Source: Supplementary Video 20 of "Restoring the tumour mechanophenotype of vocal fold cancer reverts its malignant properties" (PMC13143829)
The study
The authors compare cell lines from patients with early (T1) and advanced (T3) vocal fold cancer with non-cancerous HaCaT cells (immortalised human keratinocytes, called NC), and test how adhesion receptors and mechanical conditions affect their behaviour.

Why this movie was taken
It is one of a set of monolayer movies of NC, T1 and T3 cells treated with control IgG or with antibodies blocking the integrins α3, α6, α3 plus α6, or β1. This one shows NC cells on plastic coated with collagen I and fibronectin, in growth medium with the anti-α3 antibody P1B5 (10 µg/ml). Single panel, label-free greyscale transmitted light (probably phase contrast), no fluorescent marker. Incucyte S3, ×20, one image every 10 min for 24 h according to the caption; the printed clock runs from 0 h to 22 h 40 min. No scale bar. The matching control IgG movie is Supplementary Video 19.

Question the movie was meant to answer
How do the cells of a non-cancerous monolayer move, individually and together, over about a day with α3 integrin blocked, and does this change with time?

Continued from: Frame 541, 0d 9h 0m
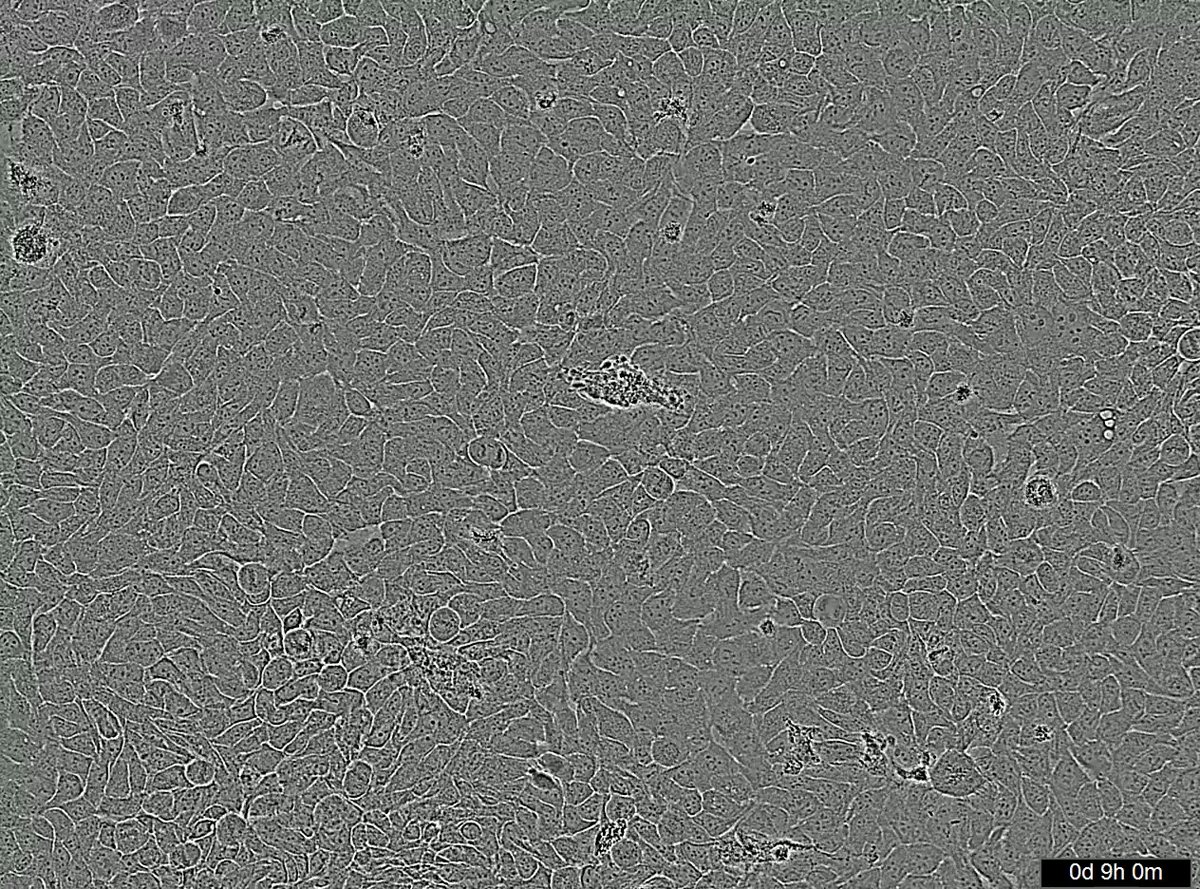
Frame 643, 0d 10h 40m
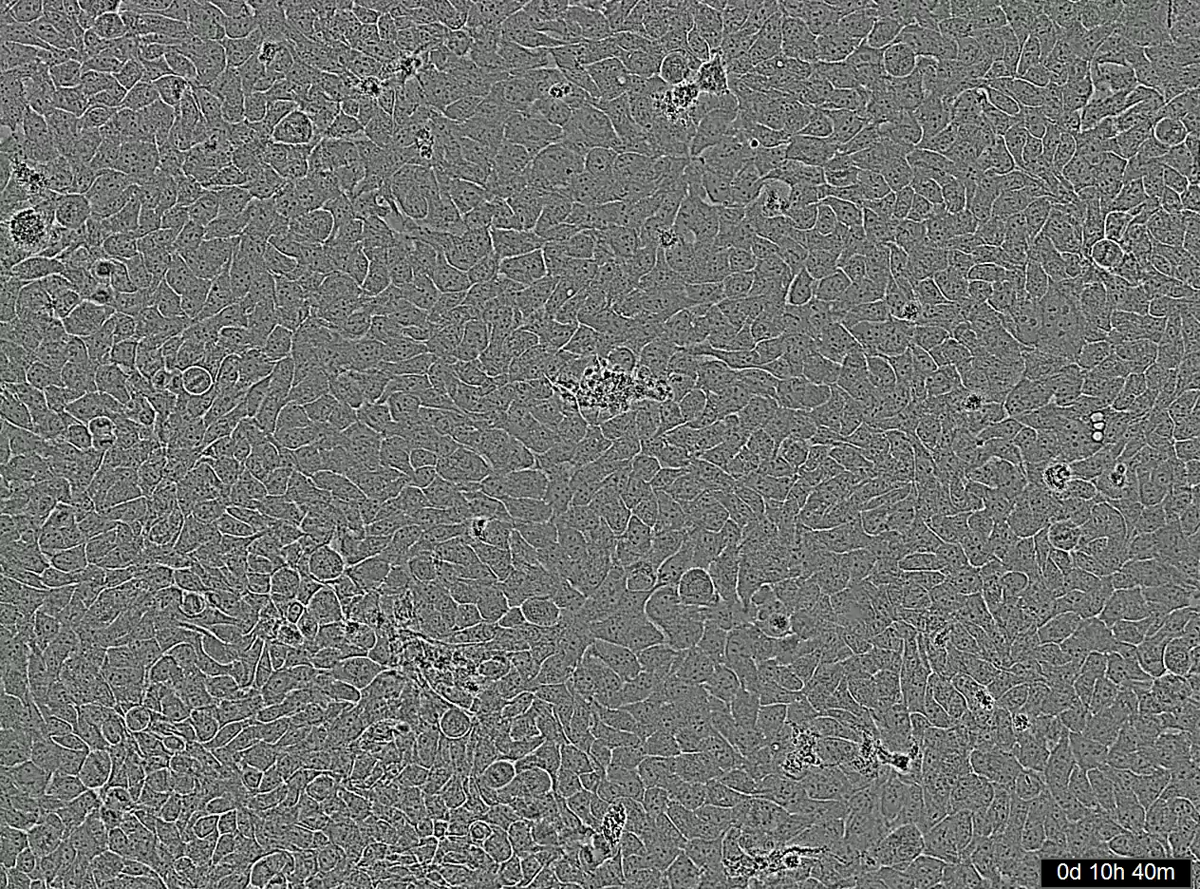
The keratinocytes close the remaining gap left of centre by about 9 h 50 min, so spreading still fills defects that persisted for hours with α3 blocked. The very large cell at lower right stays rounded until 9 h 30 min, is two dark bodies at 9 h 40 min, and by 10 h flat cells occupy its place. This is the third large cell to split into compact bodies that re-spread, so great size does not by itself stop these cells dividing.

Division continues: a dark pair appears left of centre at 10 h 20 min and has flattened by 10 h 40 min, while another pair, probably new daughters, lies near the left edge. At upper centre, a second granular clump appears by 10 h 40 min, probably another death. The central dead cell's fragments loosen, perhaps tugged by moving neighbours.

One upper-left clump drifts most of a cell width toward the top edge, while the lower clumps barely shift. Movement therefore remains regional, without sheet-wide flow.

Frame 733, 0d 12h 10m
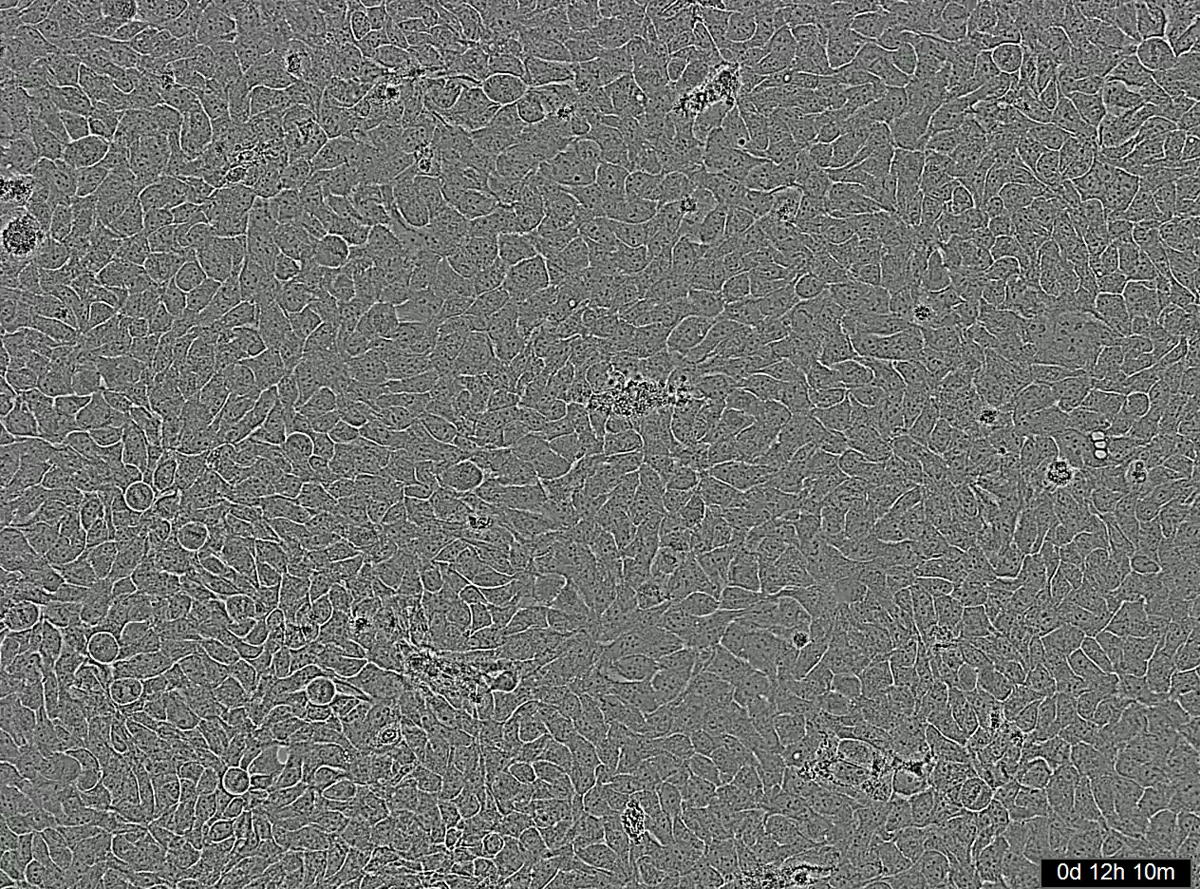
The keratinocytes keep dividing, and the sheet now absorbs the shape changes with few lasting openings. Near the left edge, a rounded cell beside the large granular body at 10 h 50 min is a touching pair at 11 h and has merged into the layer by 11 h 10 min; two more cells close by divide by 11 h 20 min and 11 h 40 min. With α3 blocked, daughters therefore still re-spread within about 10 to 20 min. Rounded cells flanking the central fragments appear by 11 h 40 min and have flattened by 12 h 10 min. Several others round up in the crowded lower-left region, some with a plate-like chromosome band, so crowding has not stopped cells entering mitosis there.

The sheet itself makes almost no net movement. Cells and debris everywhere step right and down together by about a quarter of a cell width between 11 h 50 min and 12 h 10 min, but the IgG well steps in the same way at the same time, so this is the plate shifting and not tissue flow. Apart from that step, cells only rearrange locally against their neighbours, and the dead-cell clusters are carried little.

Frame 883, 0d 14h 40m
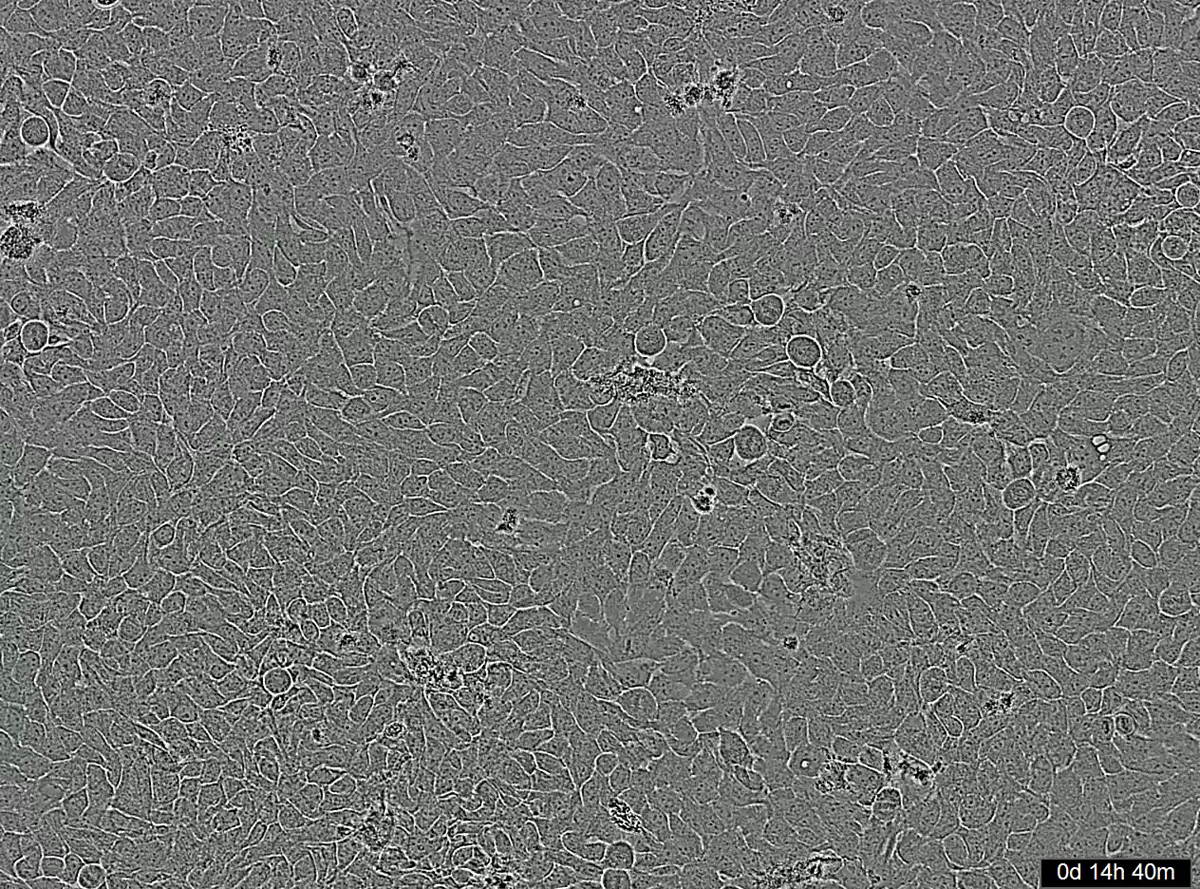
The keratinocytes keep turning over within a closed sheet: at least one cell dies while waves of mitotic rounding shift from place to place. Below the central fragments, a vesiculated cluster appears by 12 h 20 min and condenses into two dark, bright-edged bodies by about 13 h. Its neighbours stay packed around it, so this fits apoptosis with extrusion, though height cannot be judged. A broader granular patch emerges to its right by 13 h 30 min, perhaps another death.

The rounded cells in the lower left largely flatten by 13 h. Right of centre, a cell with a plate-like chromosome band at 13 h 20 min is two daughters at 13 h 30 min and has rejoined the layer by 13 h 50 min. Several others round up around the central fragments by 14 h 40 min, exposing narrow rims of substrate, so division and re-spreading have not visibly failed with α3 blocked.

Motion stays slow and regional. One clump left of centre shifts right by most of a cell width, one on the right drifts toward the top edge, and others barely move, so neighbouring parts of the sheet do not share a direction.

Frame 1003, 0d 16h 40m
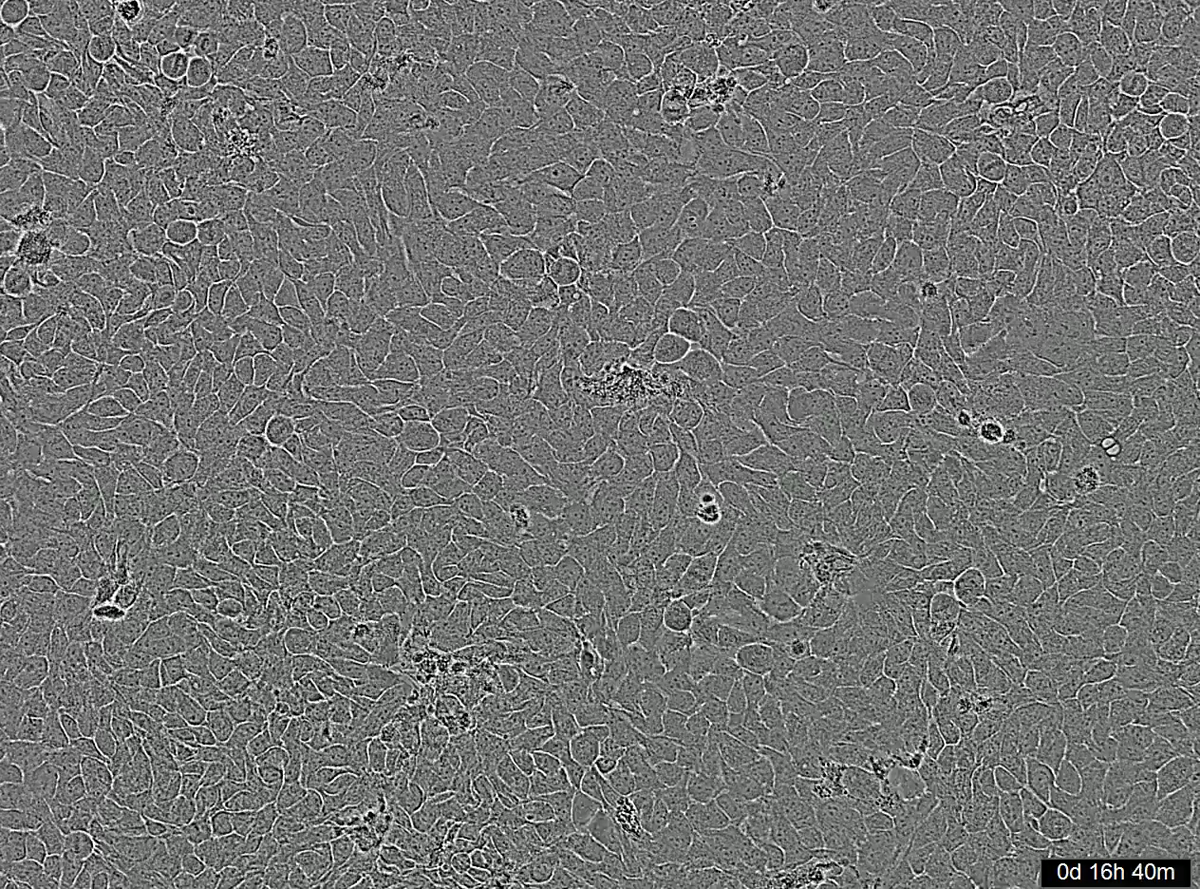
The keratinocytes finish the mitotic wave around the central fragments, and the sheet closes back over the exposed rims. A chromosome plate is visible in one of those rounded cells at 15 h, and most have flattened by 15 h 20 min. Division then appears elsewhere: paired chromosome masses lie beside the granular patch at 15 h and at lower right at 16 h and 16 h 20 min. At upper left, a rounded cell becomes a touching pair by 16 h 40 min.

Two probable deaths punctuate this. Near the left edge, a compact bright-edged body appears by 15 h 20 min; right of centre, irregular granular material gives way to dense round bodies by 15 h 40 min. Neighbours stay joined around both, as in apoptotic extrusion.

Most clumps now shift only about a third of a cell width or less, many to the right, although one at upper centre climbs further. Continued division may be crowding the sheet toward jamming, but debris is an imperfect tracer, and slowing cannot be assigned to P1B5 without the IgG control.

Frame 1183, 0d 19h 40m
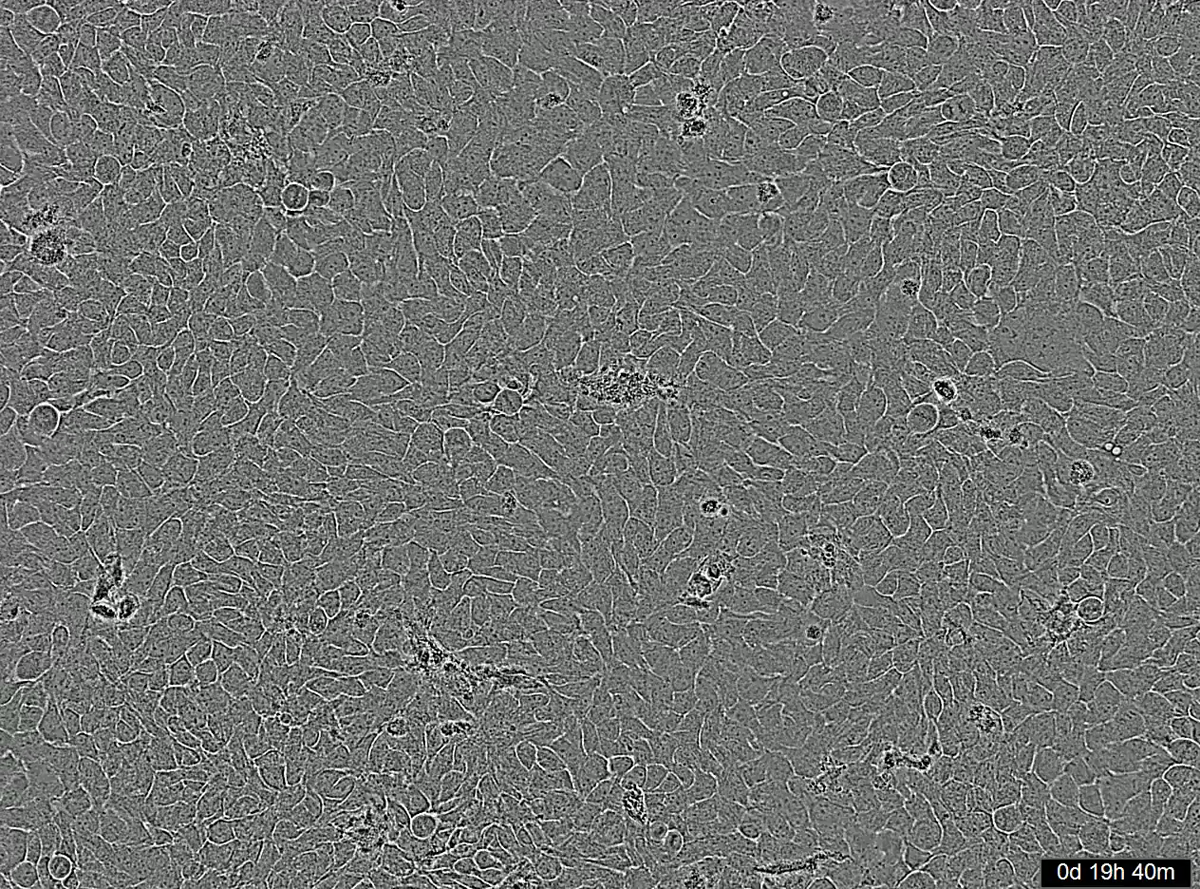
The keratinocytes hold a closed, slow-moving sheet while division and death continue side by side. Right of centre, two adjacent cells are rounded at 17 h 10 min and have rejoined the layer by 17 h 40 min, as another cell lower down shows a chromosome plate. Rounded cells near the left edge and at upper left of centre likewise flatten within about an hour, so mitosis and re-spreading still work late in the α3 block.

At least two cells probably die. A granular cluster appears below the central fragments by 17 h 40 min and persists; on the right, a dark, narrow cell at 18 h 10 min becomes a compact, bright-edged body by 18 h 40 min. No lasting gap opens around either, consistent with extrusion.

Most clumps shift less than half a cell width in three hours, without the earlier rightward bias, although one at upper centre moves nearly a cell width and a lower-left clump is drawn out. This supports slowing toward jamming, but with local rearrangement persisting.

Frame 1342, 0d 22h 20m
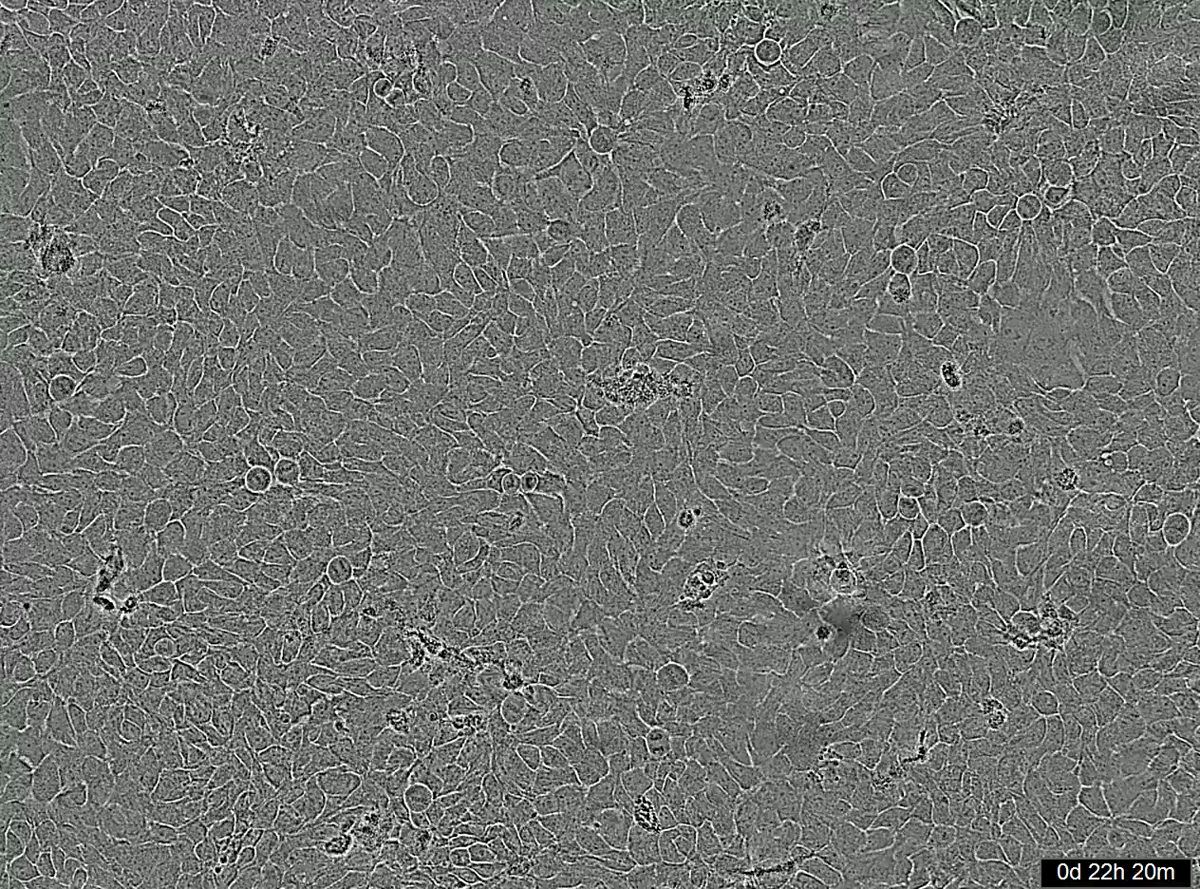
The keratinocytes keep dividing and dying within a closed sheet almost a day into the α3 block. Left of centre, one cell is rounded at 21 h 50 min and has become two small touching bodies by 22 h 20 min, as expected of new daughters. Further to the left, two neighbouring cells round up together from about 21 h 40 min; one shows a chromosome plate from 21 h 50 min, and neither has divided by 22 h 20 min. Right of centre, two rounded cells present at 20 h 30 min are flat by 21 h, so re-spreading remains quick.

The granular patch toward the right edge has condensed into two adjacent, bright-edged clusters by 21 h, ringed by radially drawn neighbours, and a rounded outline lies between them from 21 h 50 min. A second patch nearer the centre also tightens. Apoptotic fragments being gathered or extruded, with junctions pulling on the neighbours, would explain both, but debris compaction alone is possible. The soft shadow beside the second patch is probably out-of-focus material, not a gap.

One upper-centre clump moves most of a cell width toward the top; others move less, in differing directions. Slow local rearrangement persists, but complete jamming is not supported.

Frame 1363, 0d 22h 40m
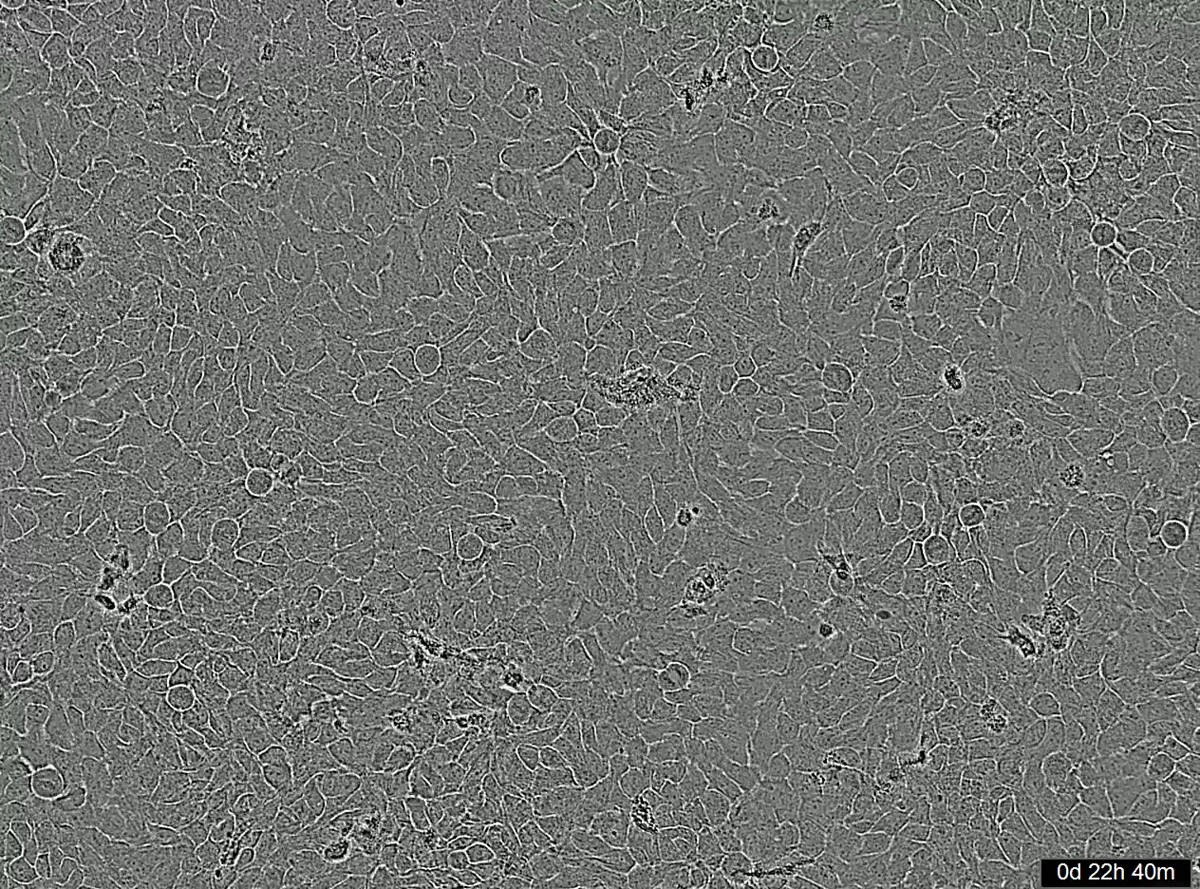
The keratinocytes end the movie as they have behaved throughout: joined, dividing and rearranging locally. The two small bodies left of centre have flattened into the layer by 22 h 40 min, which supports daughters re-spreading within about 20 min. Further left, the cell that held a chromosome plate since 21 h 50 min splits only at 22 h 40 min, while its rounded neighbour stays round, so metaphase can last 40 min or more. Right of centre, two neighbouring cells become rounder by 22 h 30 min with their neighbours' edges drawn toward them, probably at mitotic entry under persistent junctional tension.

The rounded outline between the two dead-cell clusters toward the right edge is no longer evident at 22 h 40 min, perhaps because a cell there has re-spread. The soft shadow disappears over intact cells, confirming that it was not a gap.

Over the day, cells with α3 blocked do not disperse. Apart from a shared drift of up to a cell width, mostly in the first few hours, they do not flow as one sheet, and their local speed falls by about 40%. In the matching IgG movie the sheet flows together by several cell widths, mainly in the first 10 h, and also slows. Slowing is therefore not specific to P1B5, whereas weak collective flow may be, though one field of each cannot prove it.

